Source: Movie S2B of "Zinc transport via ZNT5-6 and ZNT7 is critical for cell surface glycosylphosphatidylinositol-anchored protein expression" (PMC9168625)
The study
The authors disrupt the zinc transporter genes ZNT5 and ZNT7, which supply zinc to the early secretory pathway, in cultured human cells and in medaka fish (Oryzias latipes), and test what this does to GPI-anchored proteins and, in the fish, to movement and touch response.

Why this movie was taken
It is one of a set in which medaka of different Znt5/Znt7 genotypes are filmed without touch (A movies) and when touched with a fine needle (B movies). This one is the touch test of a Znt5+/-;Znt7+/- larva, carrying one disrupted copy of each gene. The matching figure gives larval age as 7 to 8 days postfertilization. Single panel, 640 by 480 pixels, with no printed labels, clock or scale bar. No colour is described as a reporter in this movie. The disrupted alleles carry mCherry (Znt5) or EGFP (Znt7) for eye fluorescence, used to select fish. Frame interval and scale are not stated; many of the 298 frames are repeats (about 127 distinct).

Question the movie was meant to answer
Does a larva of this genotype respond to touch with a needle, and if so, how?

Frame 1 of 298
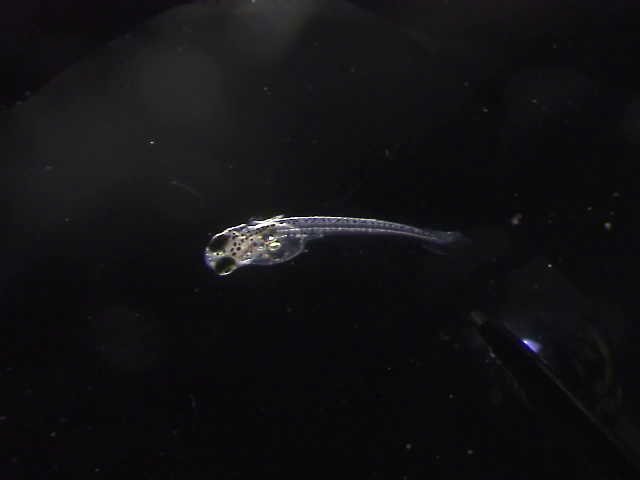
A hatched medaka larva rests in open water with the needle near its tail but not yet touching it, so this frame sets the baseline before the reflex is tested. In fish larvae generally, touch excites sensory neurons in the skin, trigeminal in the head and Rohon-Beard or dorsal root ganglion cells in the trunk and tail. Their signals reach hindbrain and spinal circuits, where reticulospinal cells such as the Mauthner neurons can trigger a fast body bend. Motor neurons then drive the segmented trunk muscle in alternating waves that push the fish away.

The test asks whether that whole chain works with one disrupted copy each of Znt5 and Znt7. These transporters load zinc into the early secretory pathway, and the study asks how their loss affects GPI-anchored proteins, some of which serve neurons. The remaining copies may well be enough, but only the response can show it.

Scattered light reveals well-formed eyes, pigment cells over the head, a rounded belly and a long, slender muscular trunk ending in a fin. The body curves only gently, with no sharp escape bend, consistent with rest or gliding; one frame cannot tell which.

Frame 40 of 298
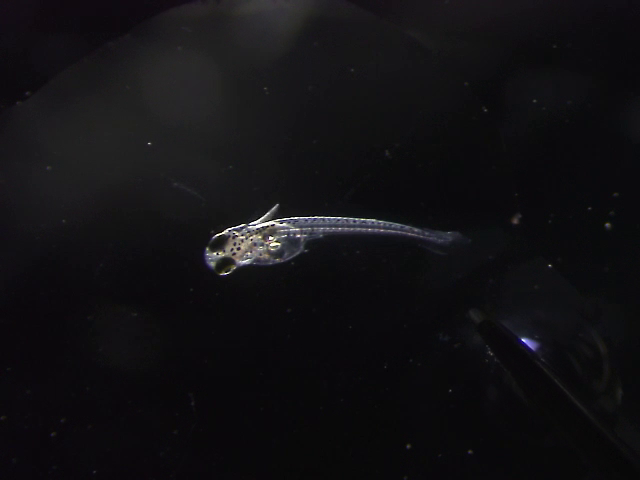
The larva holds station while beating a pectoral fin, so its fin motor circuit and muscles are working before any touch. The fin swings out from the flank and folds back at a steady pace, about one stroke per 15 frames, and is on its third outward swing now, while head and trunk stay in place and the trunk keeps the same gentle curve. That settles the earlier uncertainty: the fish is resting, not gliding.

Each stroke needs abductor muscle to pull the fin out and adductor muscle to draw it back. In fish larvae generally, motor neurons of the caudal hindbrain and anterior spinal cord drive these muscles, and the fins can beat without the trunk waves of swimming. In larval zebrafish the fins stir water along the body for gas exchange across the skin (PMC4097112). The strokes here may do the same or make small postural corrections; the frames cannot separate these.

The needle still sits clear of the tail and the trunk shows no escape bend, so this is not a touch response, and the reflex remains untested.

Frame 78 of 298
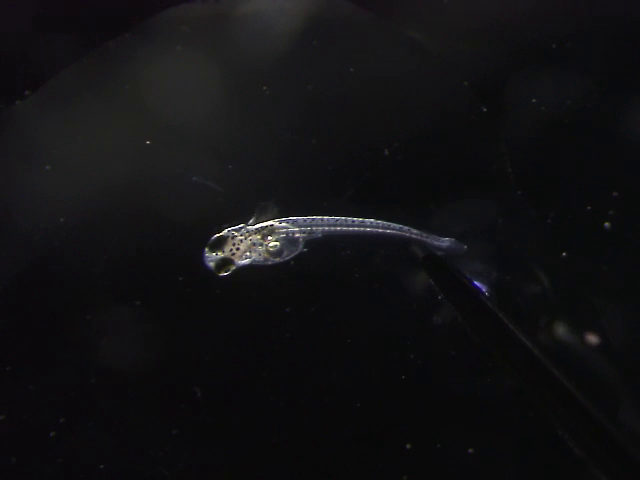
The larva keeps beating its pectoral fin and holding its place while the needle closes in over about a third of a body length, so no escape command has yet reached its trunk muscle. The fin still alternates between spread and folded, and is in mid-stroke now, while head and most of the trunk stay put.

Only the tail end changes: it leans a little toward the needle, by about 2 percent of body length, advancing as the needle advances and pausing when it pauses. Such coupling points to a passive pull, through water, the surface film or contact with the fin, rather than to muscle; light bending around the needle could exaggerate it. The tip now lies against or just beside the tail near its fin, but a single view cannot show whether it presses on skin, so sensory endings may be excited only weakly or not at all.

Fish larvae can also sense water movement through lateral-line hair cells, and looming objects by eye. This gradual advance probably stayed below the threshold of both, so a bend at firm contact would point more to touch. Stillness so far is not evidence of a sensory defect.

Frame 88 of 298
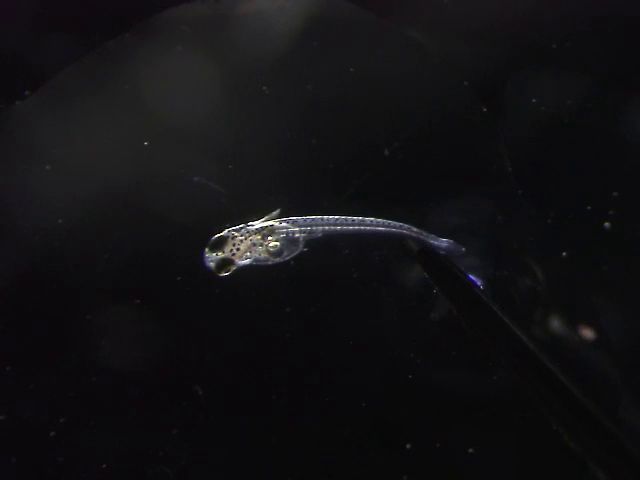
The larva has still not escaped, but its tail now seems to feel the needle mechanically: the trunk just ahead of the tip has shifted slightly away from it. The needle has crept forward by about 3 percent of body length, and the tail end beyond it leans a little further toward the needle side. The shift is less than 1 percent of body length, yet that stretch of trunk had stayed still throughout the approach, and the head has not moved with it.

The simplest reading is that the needle is pushing on the flank and deforming the skin, where touch-sensitive neurons end. The first contraction of an escape could also shift the trunk this way, and light bending around the needle may add to it, so one view cannot settle which.

The pectoral fin folds against the flank and then swings out again, so its motor circuit keeps running and no strong one-sided command has yet taken over the trunk. A lag before the response would be expected while input builds to threshold, and says nothing yet about whether single copies of Znt5 and Znt7 suffice.

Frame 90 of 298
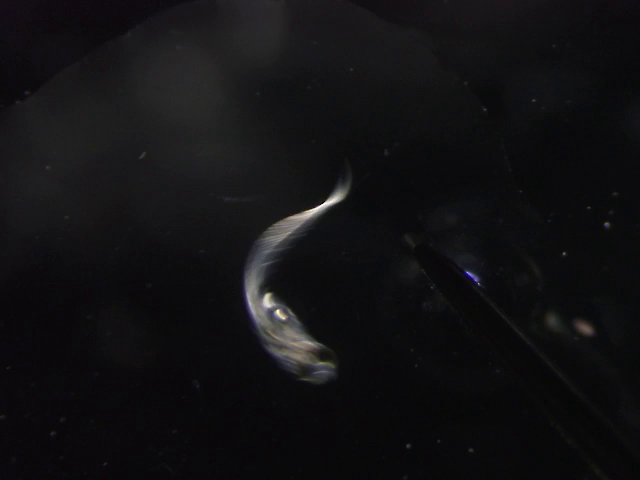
The larva has launched an escape: within two frames its trunk muscle takes over from quiet fin beating, bending the body deeply and swinging the head through well over 90 degrees. The front body curls toward the side where the needle lay, so muscle there has probably shortened strongly. The tail end curves the other way, as expected if the bend is travelling tailward or a counterbend has begun, though water drag could add to it. The tail is now clear of the needle, which has hardly moved, so the fish pulled itself away.

Contact probably fired skin sensory neurons and, through spinal and hindbrain circuits, motor neurons. Mauthner cells may have taken part, but the frames cannot show it, nor whether an earlier bend was missed. Water motion or coincidence is less likely given the timing. The touch-to-muscle pathway therefore appears to work with one disrupted copy of each gene; whether its strength is normal needs wild-type comparison.

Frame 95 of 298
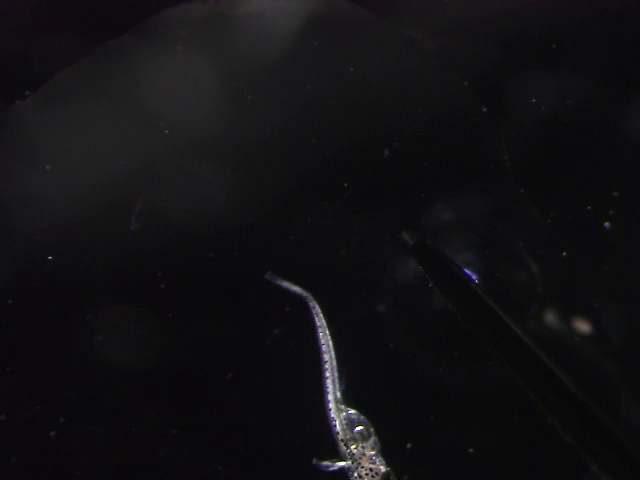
The larva has turned its escape bend into forward travel: the deep body curve has unwound, and the belly lies rather more than half a body length from where the bend was seen, with its head now leaving the view. The needle stayed put, so trunk muscle, not pushing by the needle, probably supplied the thrust. The tail, which trailed toward the needle side, now ends in a bend toward the opposite side while the trunk ahead of it is nearly straight. This fits a bend that has travelled tailward after muscle on the other side took its turn, as spinal circuits alternate left and right, but too few frames are distinct to count strokes.

The body is sharp where it was smeared before, so most of the speed has probably gone already. One pectoral fin stands out from the flank. Larval zebrafish drop these fin movements in the fast swims of an escape and use them again when they slow (PMC3281131), so the fin may be braking, steering or resuming its beat. The double heterozygote thus follows its turn with coordinated displacement, not just a twitch.

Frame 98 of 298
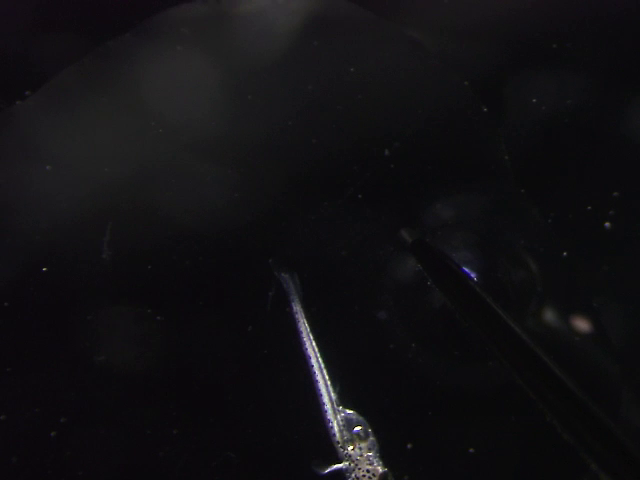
The larva is ending its escape: its last tail bend has straightened out, and no new bend follows in this frame. The belly and shoulder region have barely moved since the previous view, so the body is no longer being carried forward.

The tail end stays in nearly the same place while the trunk ahead of it swings into line, making one straight axis. Muscle that held the bend has probably relaxed, letting the springy notochord and stretched tissues straighten the body; a weak contraction on the opposite side could do the same. The lack of forward progress argues against another strong swimming stroke.

The pectoral fin still stands out, which fits braking or steadying, though one posture cannot separate these from renewed resting beats. The double heterozygote's motor circuits thus appear able to end the response as well as start it, rather than leaving the trunk locked in contraction.

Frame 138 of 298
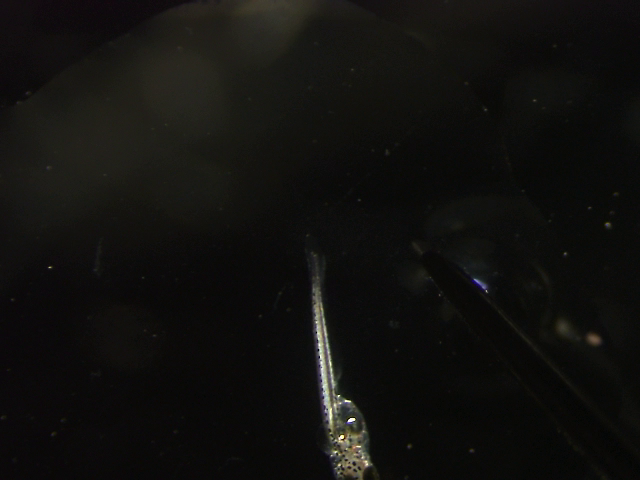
The larva has gone back from escape to resting control: its trunk muscle stays quiet while its pectoral fin beats again. The fin on the side away from the needle repeatedly extends and folds against the flank, so the outstretched posture seen earlier was probably part of a renewed stroke rather than braking alone.

The straight body turns slowly by roughly 10 to 15 degrees about the belly, with the tail swinging toward the needle side and the fish slipping slightly backward. No bend travels along the trunk, so swimming waves are not driving this turn. Drag or reverse thrust from the fin could produce both movements, but nearby particles also shift, so leftover currents may contribute, and the other fin cannot be seen.

The needle remains clear of the body. The double heterozygote's response therefore looks like a brief burst followed by a return to fin beating, with no prolonged trunk activity or obvious exhaustion of the fin muscles.

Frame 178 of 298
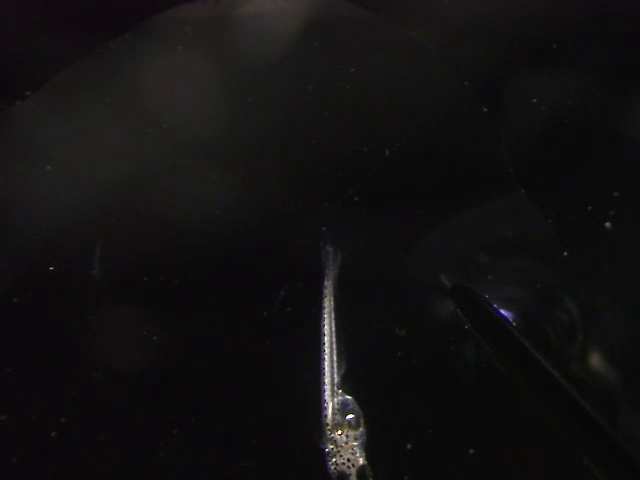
The larva stays in resting control, holding itself with its pectoral fin while its trunk muscle remains silent. The fin on the side away from the needle still opens and folds back at intervals, and the trunk stays straight with no bend passing along it, so the escape circuit has not restarted and no swimming wave is under way.

The body keeps turning in the same direction, but only by about 5 degrees, less than half the previous turn, and slips tailward by only a trace. The fin goes on beating while the turn fades, so steady fin thrust alone explains it poorly. Particles on the two sides of the tail drift in different directions while distant ones hardly move, which fits a local, dying swirl left by the escape. Fin thrust may still contribute, since the far fin is hidden, and the needle's own movement may stir nearby water.

The needle draws back during the interval, and the fish does not react. With no new contact, that says nothing about fatigue or habituation of the touch pathway.

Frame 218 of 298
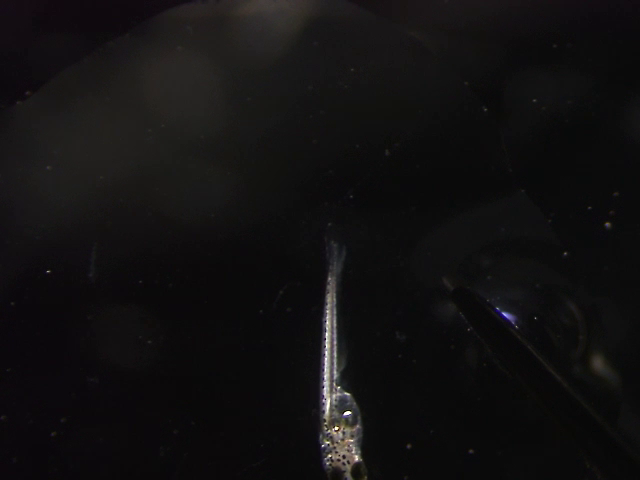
The larva remains in resting control, with fin muscle active and trunk muscle quiet. Its pectoral fin swings out from the shoulder, folds against the flank, opens again and is folded now, so the fin motor circuit still drives repeated strokes well after the escape. No bend passes along the straight trunk.

The body's turn has dwindled to only a degree or two, and it slips tailward by just a trace while most distant particles stay put. The fins are probably producing nearly balanced thrust, although the far fin is hidden and a weak local current near the fish remains possible, since a few nearby particles still drift.

The needle stays away and almost motionless, so the touch pathway receives no visible new stimulus. This quiet supports a self-limited escape in the double heterozygote, without a delayed swimming bout or a trunk spasm so far, but it does not test whether the fish could respond again.

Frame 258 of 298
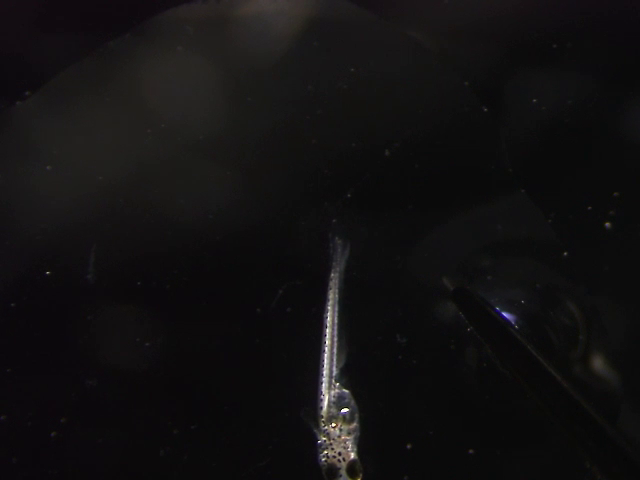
The larva keeps the same resting control, driving its pectoral fin while leaving its trunk muscle out of action. The fin on the side away from the needle opens and folds twice and is partly open again now, so its motor neurons still recruit the opposing fin muscles in turn, with no sign of fading. One stroke takes about 17 or 18 frames, close to the 15 or 16 before the touch, so the fin rhythm appears to have come through the escape little changed; repeated frames could hide faster beats.

The body turns by only about 2 degrees, the tail leaning toward the needle side, and slips tailward by a trace. The tail may be very slightly curved, but no bend travels along it, so this is probably passive posture or weak muscle tone rather than swimming. The turn has almost died away while the fin beats on, so a fading local current is a better explanation than fin thrust alone, though the far fin is hidden.

The needle stays still and clear of the skin, so continued quiet after the escape is the expected state of an unstimulated fish, not evidence about touch sensitivity.

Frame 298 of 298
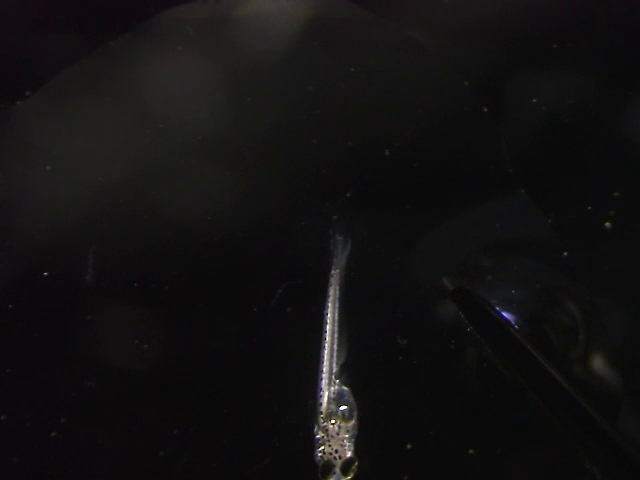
The larva ends the movie still under resting control: its fin muscles remain active and its trunk muscle sends no swimming wave down the body. The pectoral fin on the side away from the needle makes two more strokes and ends folded, so alternating drive to its abductors and adductors persists. The tail stays almost in place while the head shifts very slightly away from the needle side, leaving a turn of only about a degree and a trace of tailward slip. Weak flow, or small imbalances in fin thrust, could explain that.

Across the movie, this double heterozygote answered the needle's close approach, and probably a push on its tail, with a deep bend, a short displacement and a return to fin beating. One working copy each of Znt5 and Znt7 therefore appears enough to support an escape response in this fish. The single trial cannot show normal threshold, speed or repeatability, nor reveal zinc loading or GPI-anchored protein levels; those need sibling comparisons and molecular measurements.

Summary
Fish larvae generally detect touch through skin sensory neurons, which excite hindbrain and spinal circuits that drive trunk muscle; pectoral fins have their own motor circuits. Times are frame numbers because no interval is given. From frames 1 to 88 this Znt5+/-;Znt7+/- larva rested with its trunk gently curved and a pectoral fin beating about once per 15 or 16 frames. The needle came beside the tail by 78, the tail end leaning slightly toward it, and by 88 the trunk ahead of the tip had shifted slightly away, probably pushed. By 90 trunk muscle had bent the body deeply and swung the head by about 120 degrees. By 95 the belly lay about 0.8 body length from its resting place and had nearly stopped; by 98 the body was straight. Fin beating then continued to 298 at about one stroke per 17 or 18 frames, with no new trunk wave, while a slow turn and tailward slip died away. The motor system thus switched from fin control to a brief trunk burst and back.

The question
The movie answers largely yes. After the needle reached its tail (78) and probably pushed it (83 to 88), this larva bent sharply (90), moved away (95), straightened (98) and kept to fin beating. Passive pushing is an unlikely cause of the bend: in the companion Znt5-/-;Znt7+/- touch movie the needle moves the tail and no escape bend follows. A spontaneous bout cannot be excluded, because the untouched larva of the same genotype also starts vigorous swimming on its own, but the timing favours touch. One working copy of each gene appears sufficient for a coordinated escape in this fish. The wild-type larva in its touch movie left the view within a few frames, whereas this one stopped at the edge; one fish of each cannot show a deficit. Nor can one trial, with many repeated frames, show normal threshold, latency or reliability, or anything about GPI-anchored proteins.

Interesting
First, the front body curled toward the needle side (90). The wild-type larva's first visible bend curved away from the needle, and young zebrafish touched with a needle turned away in all eight cases, while activating a single touch neuron usually gave turns toward the stimulus (PMC4904276). Weak input could explain this larva's turn, or a first bend away was missed between distinct frames. I am sure of the direction, unsure of the cause. High-speed filming of left and right touches of graded force would test it.

Second, the larva tolerated the needle beside its tail from 78, and escaped only after the trunk there shifted. This could mean that force on the skin, not nearness, is the trigger; confidence is moderate, since the shift is under 1 percent of body length and could be the first contraction. Calibrated probes with a side view, across sibling genotypes, would separate these.

Third, after the escape the larva turned slowly, partly back toward its original heading, by about 11 degrees up to 138, then 5, then 1 or 2 per 40 frames, while its fin kept its pace. A fading swirl left by the escape fits this better than steady fin thrust; confidence is moderate. Tracking both fins and seeded particles, or immobilising the fins, would test it.

